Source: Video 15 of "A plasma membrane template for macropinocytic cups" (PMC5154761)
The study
The authors film Dictyostelium amoebae carrying fluorescent reporters for F-actin, its regulators and signalling molecules such as the lipid PIP3 and active Ras, and compare laboratory axenic strains, wild-type strains and mutants.

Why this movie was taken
It looks at PIP3 on the surface of the cell that touches the substratum after food is removed. Cells of the axenic strain Ax2, which carries an inactive gene for the RasGAP NF1, were washed free of nutrients and left under non-nutrient buffer, with no added stimulus. A companion movie shows the wild-type strain NC4 treated the same way. Single panel: confocal fluorescence of a PIP3 marker (green; which reporter is not stated) overlaid on the trans-illuminated image (grey), focused on the basal membrane. The printed clock runs from 00:00:00 to 09:30:00, read as h:min:s, about 2 min per distinct frame. Room temperature; no scale bar given.

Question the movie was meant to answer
How is the PIP3 marker distributed at the basal membrane of starving Ax2 cells, and does this change over time?

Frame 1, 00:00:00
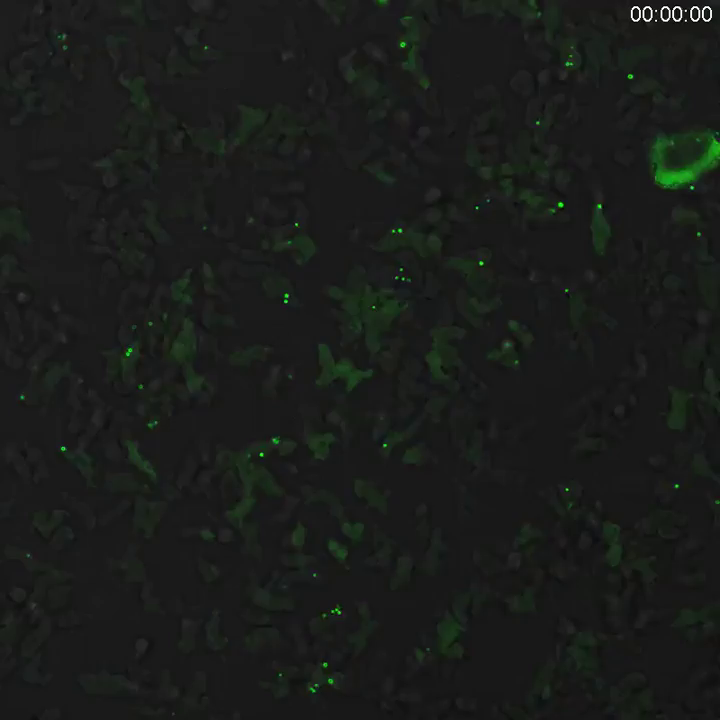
These starved Dictyostelium amoebae crawl as separate cells on the substratum, and the movie asks what PIP3 does on their basal membrane once feeding stops. At the membrane, active Ras stimulates PI3-kinase to make PIP3, and phosphatases such as PTEN remove it. PIP3 reporters generally sit in the cytosol until PIP3 draws them to the membrane, so a bright basal area reports local PIP3. In fed axenic cells, loss of the RasGAP NF1 is known to enlarge the Ras and PIP3 patches that organise macropinocytic cups. Starvation normally suppresses feeding and, over hours, starts cAMP signalling and aggregation.

At time zero most cells are irregular and spread, scattered without streams, and their marker is faint and nearly even, so I see no clear basal PIP3 domains in them. Differences in brightness between cells probably reflect reporter expression. One much larger cell is the exception: it concentrates the marker in a broad peripheral band around a dim centre, consistent with a PIP3-rich zone at its basal margin. Its size suggests a multinucleate giant, which axenic cultures can produce. The small bright dots, some ring-like, could be macropinosomes or other vesicles, or fluorescent material outside cells; one frame cannot decide.

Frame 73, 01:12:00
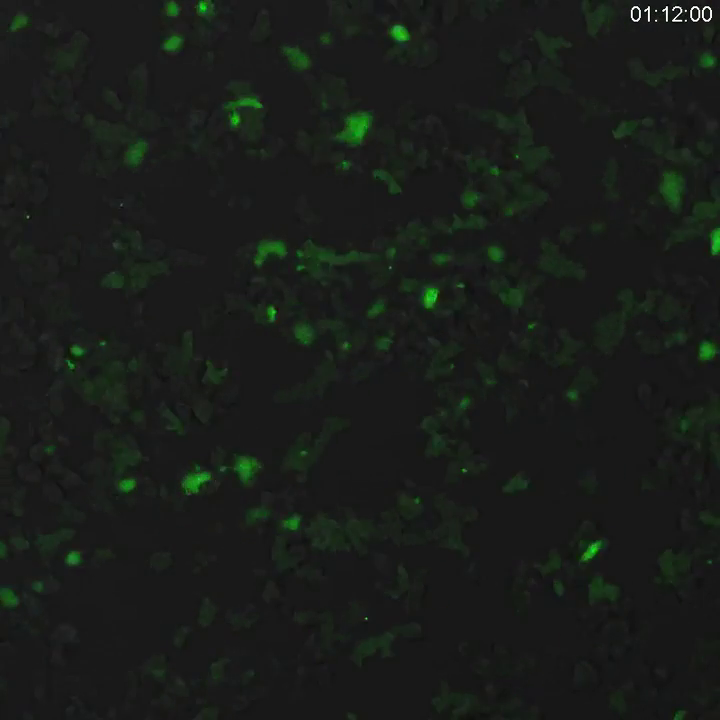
Some starving cells now form strong PIP3 domains on the basal membrane, while most keep a faint, even marker. Only a few bright areas are present through the first 36 minutes. They become more common by 48 minutes and are scattered across the population at 60 and 72. Some are arcs or bands covering part of a dimmer cell, which points to local recruitment of the marker. Others are compact and fill most of a small footprint, so a rounded or highly expressing cell is also possible.

Bright sites differ between samples 12 minutes apart, so the domains are probably transient, as expected if Ras and PI3-kinase fire excitably and PTEN then clears the lipid; cell movement may contribute. The giant cell's signal disappears, returns nearby and goes again, so its PIP3 zone may also be intermittent. Small dots become much rarer, consistent with declining vesicles but also with lost debris. The cells form no streams, so this rise precedes visible aggregation.

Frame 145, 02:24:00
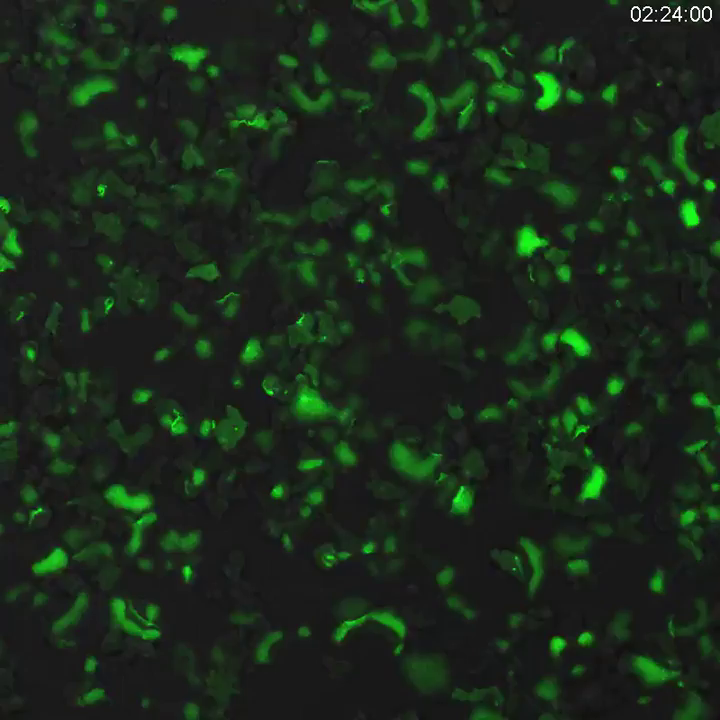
Basal PIP3 is now widespread in the starving population. From about 84 to 96 minutes broad crescents appear among the compact bright areas, and by two hours both are scattered throughout, changing little in abundance afterwards. Because this population was almost uniformly faint at first, fixed differences in reporter expression cannot explain the rise; more marker recruitment is likely, though greater flattening or a focus shift could add signal.

Some crescents border a dimmer area, suggesting PIP3 along one side of a cell; others may be whole fan-shaped cells. Either fits Ras and PI3-kinase activity spreading through the membrane with PTEN clearing PIP3 behind it, a process that weak Ras inactivation without NF1 would favour. The 12-minute spacing cannot show whether they travel as waves.

Several cells also carry thin, sharp marker lines by two hours, possibly narrow PIP3 fronts, folds or cell contacts. No streams have formed, so aggregation is not visibly under way.

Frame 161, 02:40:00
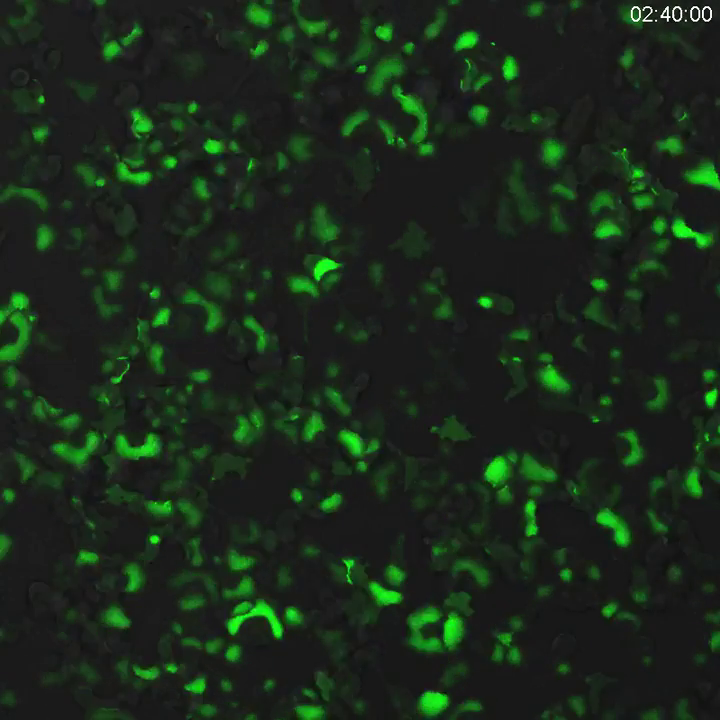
The starving population holds its high level of basal PIP3 signalling while individual domains turn over quickly. Crescents and compact areas stay about as common throughout, yet few can be matched with confidence even 2 to 3 minutes apart. Excitable firing of Ras and PI3-kinase followed by PIP3 removal would give this steady total from short-lived parts, but amoebae can crawl about a cell length in that time, so migration may explain much of it.

Many crescents are now strongly curved, some nearly closed horseshoes around a dim centre. In other Dictyostelium work, PIP3 territories travel across the basal membrane bounded by actin waves, and a territory pressed against the cell edge could look like this; so could the front of a fan-shaped cell. The crescents face many directions, which argues against a shared chemotactic cue.

Other cells stay dim, flat and jagged-edged, with mostly unrecruited marker, so signalling states differ between neighbours. Gaps between cells shift, but no streams form.

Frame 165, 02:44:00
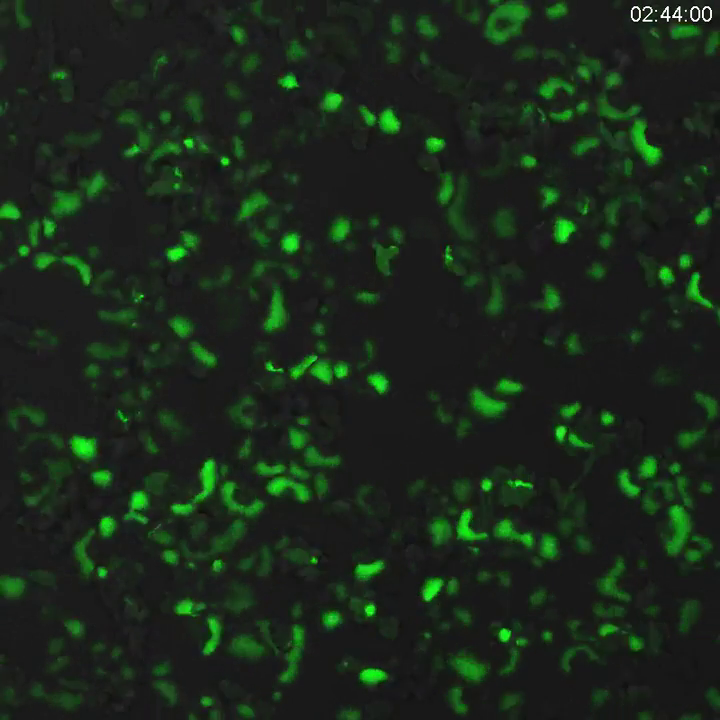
Basal PIP3 domains travel with the starving amoebae, and some last longer than I suggested: one bright domain can probably be followed through all four minutes. It moves by up to roughly its own length each minute, changing from compact to crescent and back to a short bar. Part of the rapid turnover I described earlier was therefore probably displacement.

Another crescent bordering an open gap keeps its shape for the last two minutes and advances with its convex side leading. Continued Ras and PI3-kinase activity at the advancing edge, with PIP3 removed behind, would explain this. It fits the front of a fan-shaped cell, though a wave crossing a larger basal surface remains possible.

Other domains still cannot be matched after one minute, and thin lines on dim, jagged cells come and go as quickly, so shorter-lived signalling probably coexists with these persistent fronts. Overall abundance is steady, and neighbours face different ways without streaming.

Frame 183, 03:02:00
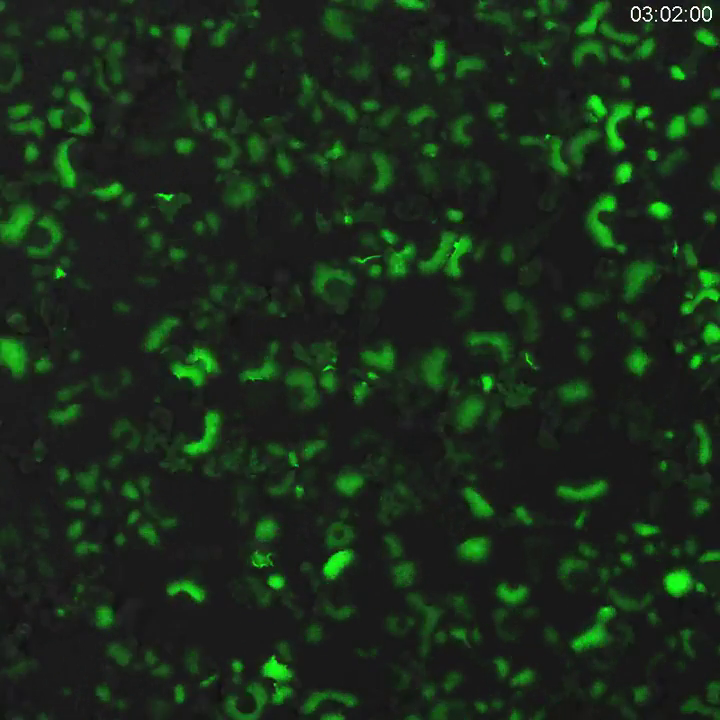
The starving amoebae keep basal PIP3 signalling high, now largely as curved fronts. Crescents and horseshoes remain throughout the population, and a few domains nearly close into rings around dim centres. A ring could be a PIP3 wave meeting the cell margin all round, or the base of a macropinocytic cup, although rings also result where a vacuole excludes marker; without membrane or actin labels I cannot choose.

Several bright crescents stand alone in open gaps with no obvious dimmer body attached. That favours fan-shaped cells whose basal PIP3 fills most of their contact area, though a thin, faint rear could be missed.

Flat, jagged cells persist with mostly unrecruited marker. One isolated jagged cell carries a thin line along its edge, so contact with a neighbour cannot explain that line; a narrow PIP3 front or ruffle is likelier. At three-minute spacing I cannot follow most domains. Crescents still face many ways and no streams form, so there is no sign of a shared chemotactic cue.

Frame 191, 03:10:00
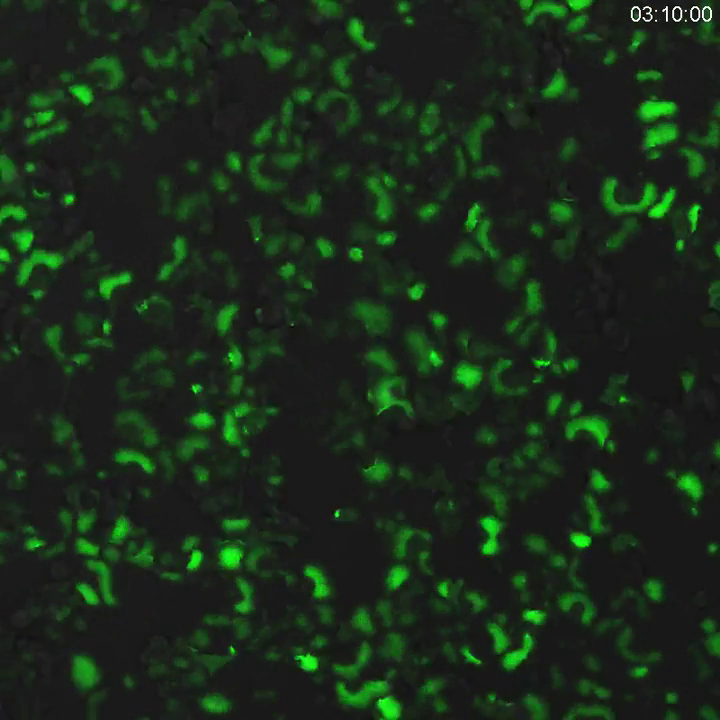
The starving amoebae are holding basal PIP3 signalling at a plateau: crescents, horseshoes and compact domains stay about as common, while individual domains move and reshape. One small crescent bordering a gap can probably be followed for the first four minutes. It moves convex side first, widening into a shallow U within a minute and then shortening again. That pattern supports a self-renewing front, with Ras and PI3-kinase probably firing ahead and PIP3 being removed behind, and the changing width suggests the active zone spreads and shrinks along the edge. Cell migration and wave travel still cannot be separated.

By the end, one broad crescent also has a thin, sharp line along its concave border. Thin lines are therefore not confined to dim, jagged cells, as my earlier notes implied; this one could be a membrane fold, a PIP3-rich rim or a contact with a neighbour.

Fronts still face many directions and gaps keep shifting, so no streaming or shared cue is evident.

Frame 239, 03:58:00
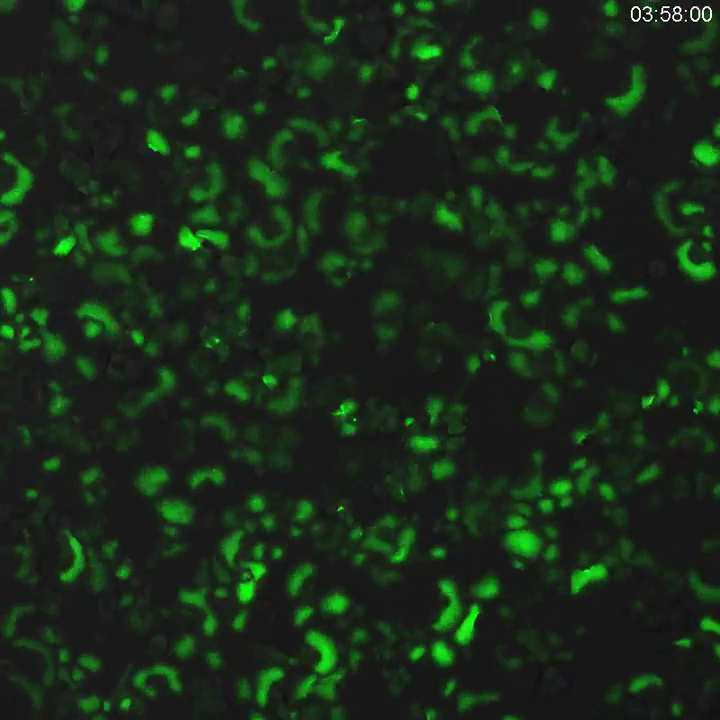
The starving amoebae sustain basal PIP3 signalling for another 48 minutes without nutrients or added stimulus. Crescents and compact domains stay about as common, which suggests that Ras and PI3-kinase activity keeps renewing itself; testing NF1's contribution needs the NC4 comparison.

A few domains now close into thick rings around dim centres, clearest near 03:42. None can be recognised eight minutes later, as expected if rings are brief stages of a spreading PIP3 wave, but a macropinocytic cup base or a vacuole excluding marker would also fit, and cells can move away in that time. Arcs vary widely in length, the longest several times the compact domains, so the active zone probably scales with the cell's contact area, and some of these cells may be unusually large.

Dim, jagged cells persist among bright neighbours, so signalling remains cell-autonomous in appearance. Fronts face many ways and gaps come and go without streams. At nearly four hours this does not exclude early cAMP signalling, which can precede visible streaming.

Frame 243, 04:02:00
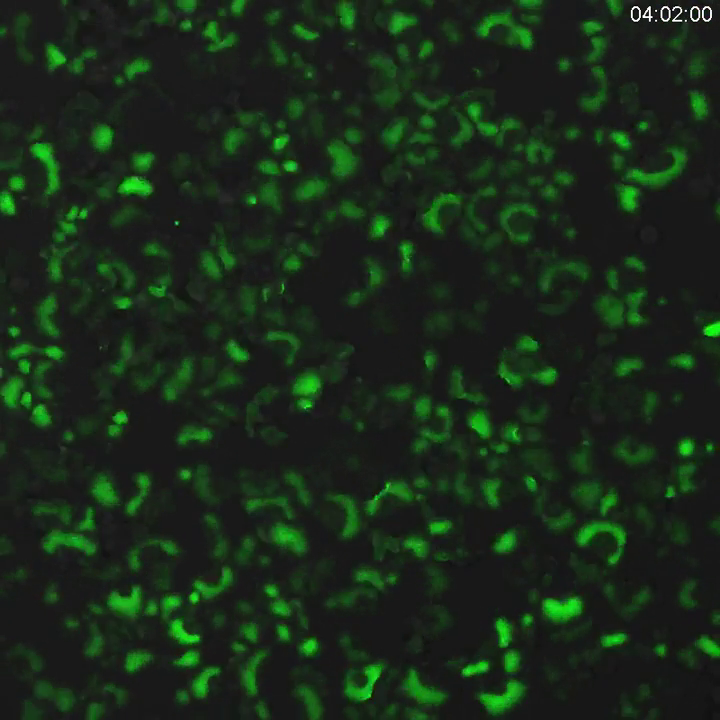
The starving amoebae stay on the signalling plateau, with crescents and compact domains about as common at the end as at the start. One probable sequence shows a PIP3 domain opening out: a compact patch at 04:00 is replaced at the same spot by a faint ring around a dim centre at 04:01, then by an incomplete U at 04:02. If this is one cell, PIP3 is probably spreading outward while PTEN clears the middle, and the ring then breaks. That favours a brief wave stage over a stable vacuole, though a macropinocytic cup, or a neighbour moving in, remains possible.

Other domains persist. A bright crescent bordering a gap can probably be followed for all four minutes, straightening into a bar within one minute and drifting steadily. At 04:00 another crescent caps a dimmer, rounded body, suggesting PIP3 along one side of a larger cell, so not every crescent is a whole fan-shaped contact area. Fronts still face many ways, without streams.

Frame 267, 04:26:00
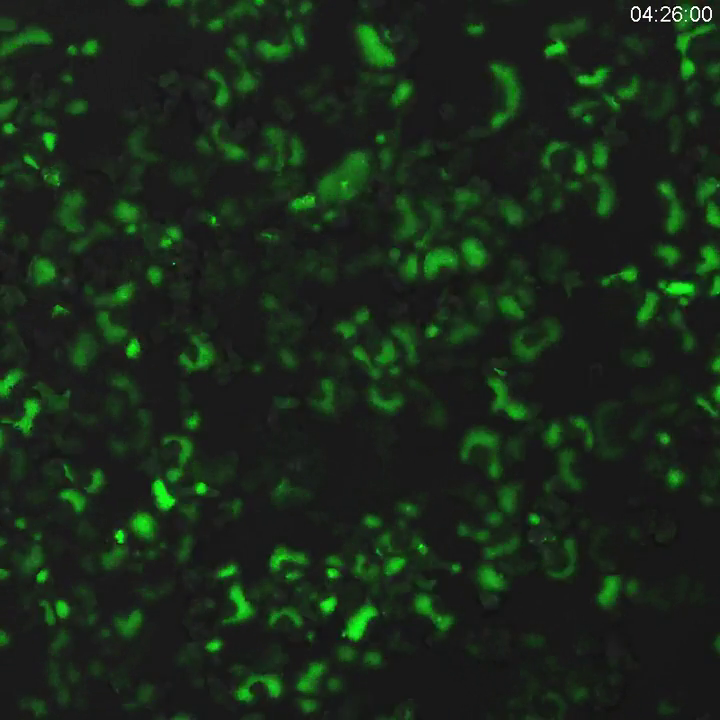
The starving amoebae keep basal PIP3 signalling active, and one unusually large domain shows how such a zone can travel and change shape. It can be followed minute by minute from 04:14 as a broad patch with a dim centre, a crescent at 04:16, a long bar at 04:18, an oblique band at 04:22, a compact fan at 04:24 and a wide, fairly even oval at 04:26, advancing steadily in roughly one direction. Its area changes little, staying about six to eight times that of a typical domain, while its outline alternates between long and compact. Its size suggests a giant, probably multinucleate cell whose total PIP3-rich area is nearly fixed and mainly rearranged; Ras and PI3-kinase activity probably spreads at one edge about as fast as PTEN clears another, although contact shape and adhesion could also set the outline. It supports the earlier idea that active zones scale with contact area.

Smaller crescents and near-rings keep appearing, but none can be followed with confidence. Open gaps look wider by the end, probably through cell migration; fronts still face many ways and no streams form, so I would not call this aggregation.

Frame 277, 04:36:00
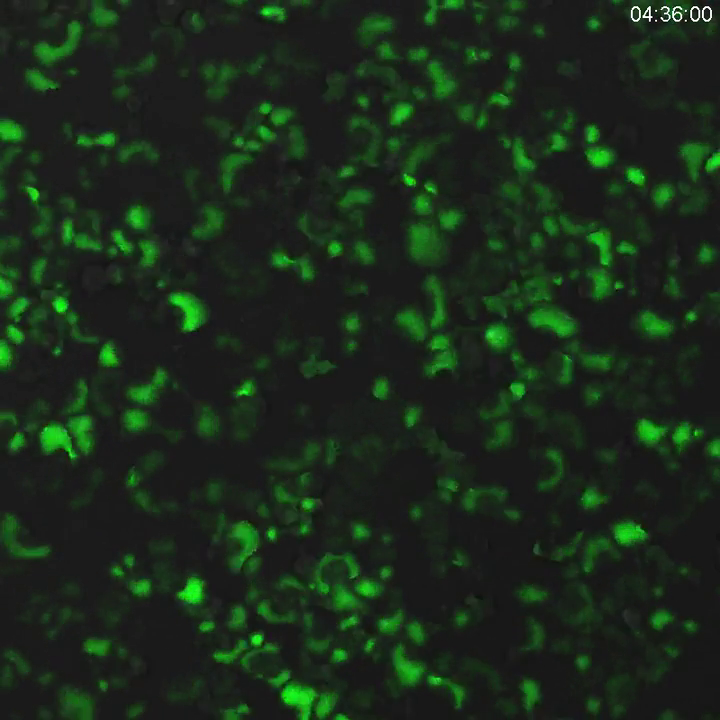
The starving amoebae continue to maintain abundant basal PIP3 domains, and the giant cell's zone now shrinks and recovers. Its oval stretches to an oblique band by 04:28 with little loss of area, then drops to a patch about half that size at 04:29 and 04:30. At 04:31 I cannot separate it from a group of compact bright domains, but a broad oval lies in the same place at 04:32 and 04:33, a large open arc at 04:34 and an even, blocky patch a little farther on at 04:36. If this is one cell, Ras and PI3-kinase activity repeatedly spreads across the contact area and is cut back by PIP3 removal; a neighbour arriving, or changing adhesion, could also explain the later shapes.

Ordinary cells show shorter continuity. Between 04:28 and 04:29 one V-shaped domain probably opens into a wide U and advances convex side first, and two neighbouring crescents persist from 04:33 to 04:34 while reshaping. These fit self-renewing fronts. Domains still face many ways and no streams form, so neighbours appear to signal independently.

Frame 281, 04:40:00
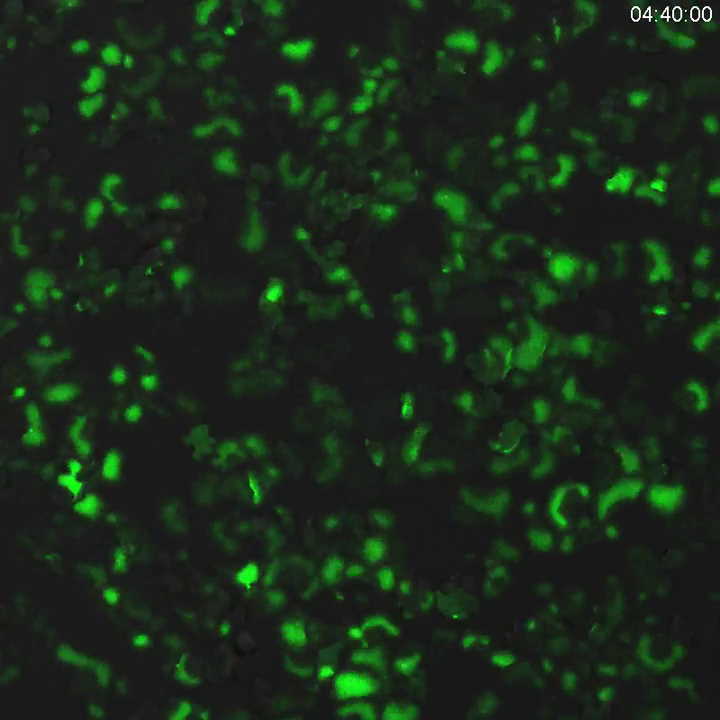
The starving amoebae keep renewing basal PIP3 at about the same level, and the giant cell's broad phase proves brief. Its even patch rounds out by 04:37, becomes a curved wedge at 04:38 and a narrow band at 04:39, and probably survives as a much smaller patch at 04:40. Having narrowed like this after 04:26 too, it probably cycles: Ras and PI3-kinase activity spreads over the contact area, then PIP3 removal or partial detachment shrinks it.

At 04:39 sharp lines mark the band's notched side, and other lines edge a few dim, rounded cells. Their appearance as the broad signal recedes suggests PIP3-bearing ruffles or folded, retracting edges, though a neighbour could be touching.

An ordinary cell beside a gap shows more persistence: its bright crescent can probably be followed throughout, condensing, pinching at the waist at 04:39 and becoming compact again while advancing steadily. That fits a self-renewing front that outlasts its own shape changes. Domains face many ways, without streams.

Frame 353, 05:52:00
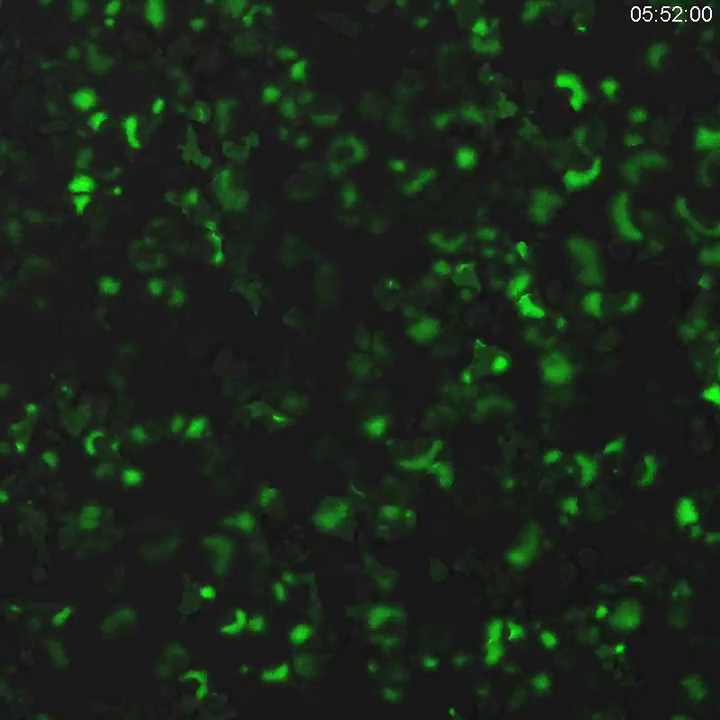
The starving amoebae keep basal PIP3 signalling going for another 72 minutes, nearly six hours after feeding stopped, so it is no short-lived response to the nutrient wash. The population has nevertheless begun to come off its plateau: strong domains hold their number until about 04:55, fall by roughly a quarter by 05:30 and then level off, so the area of basal membrane rich in PIP3 is about a third lower at 05:52. The remaining crescents and compact domains are as bright and nearly as large as before, so cells probably fire Ras and PI3-kinase less often rather than more weakly. Thick, complete rings recur, two at 04:52, one at 05:16 and one at 05:52, but none can be followed across 12 minutes. Recurrent brief rings suit spreading PIP3 waves, though cup bases remain possible.

Flat, jagged cells with mostly even marker become easier to find from 05:16 onward, as expected if more cells are between firings. At 05:52 one angular cell apparently carries compact PIP3-rich spots at its corners, suggesting confined activity within a broad contact area, unless smaller neighbours overlie it.

Compact domains form a loose row at 05:16, and a cluster of bright cells appears at 05:28, but neither persists in the next sample. They may be chance groupings or brief contacts; sustained streaming is still absent.

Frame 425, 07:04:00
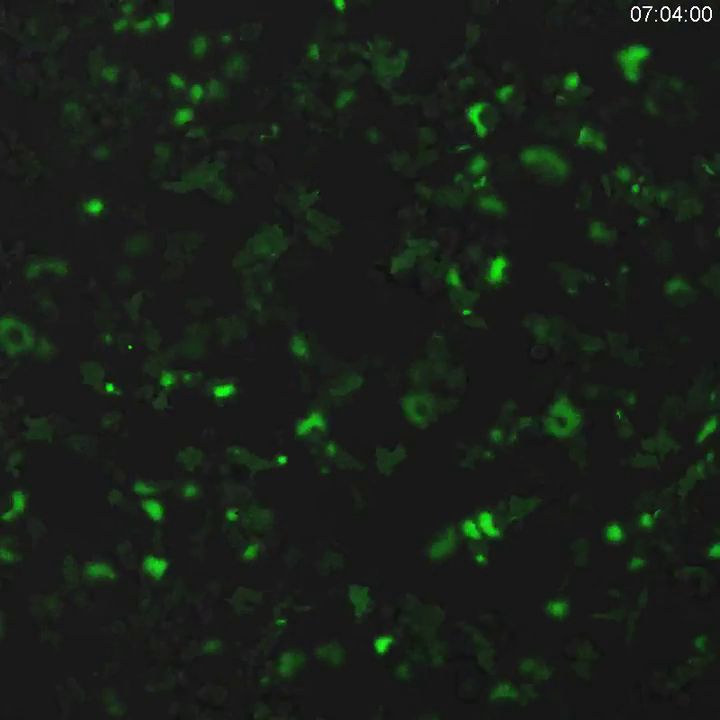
The starving population loses its basal PIP3 domains quickly in this interval: more cells keep the marker even across the basal membrane, and fewer form strong domains. Continuing the decline of the previous hour, the number of strong domains drops by more than half between 05:52 and 07:04, most steeply after about 06:30. Flat, jagged cells become conspicuous from 06:28 to 06:40, and by 06:52 to 07:04 they outnumber bright domains in many areas. The remaining domains are as bright as before, which argues against bleaching alone. Ras and PI3-kinase probably fire less often in most cells, while cells that do fire still build full-strength zones. At 07:04 three thick rings stand beside compact domains and few long crescents. The jagged cells are broadly spread, so lost contact cannot explain their missing domains; developmental downregulation of feeding signals is plausible.

From about 06:27 the population also begins to pulse: the area of basal membrane visible through the marker dips every 7 to 8 minutes. Starved Dictyostelium cells collectively move toward and away from the substratum during self-generated cAMP oscillations, with periods of 6 to 12 minutes (PMC3547869), so this is probably the first visible sign of shared cAMP signalling, well before any stream.

Some narrow cells form a loose oblique row at 07:04, possibly early alignment, but one time point cannot establish streaming.

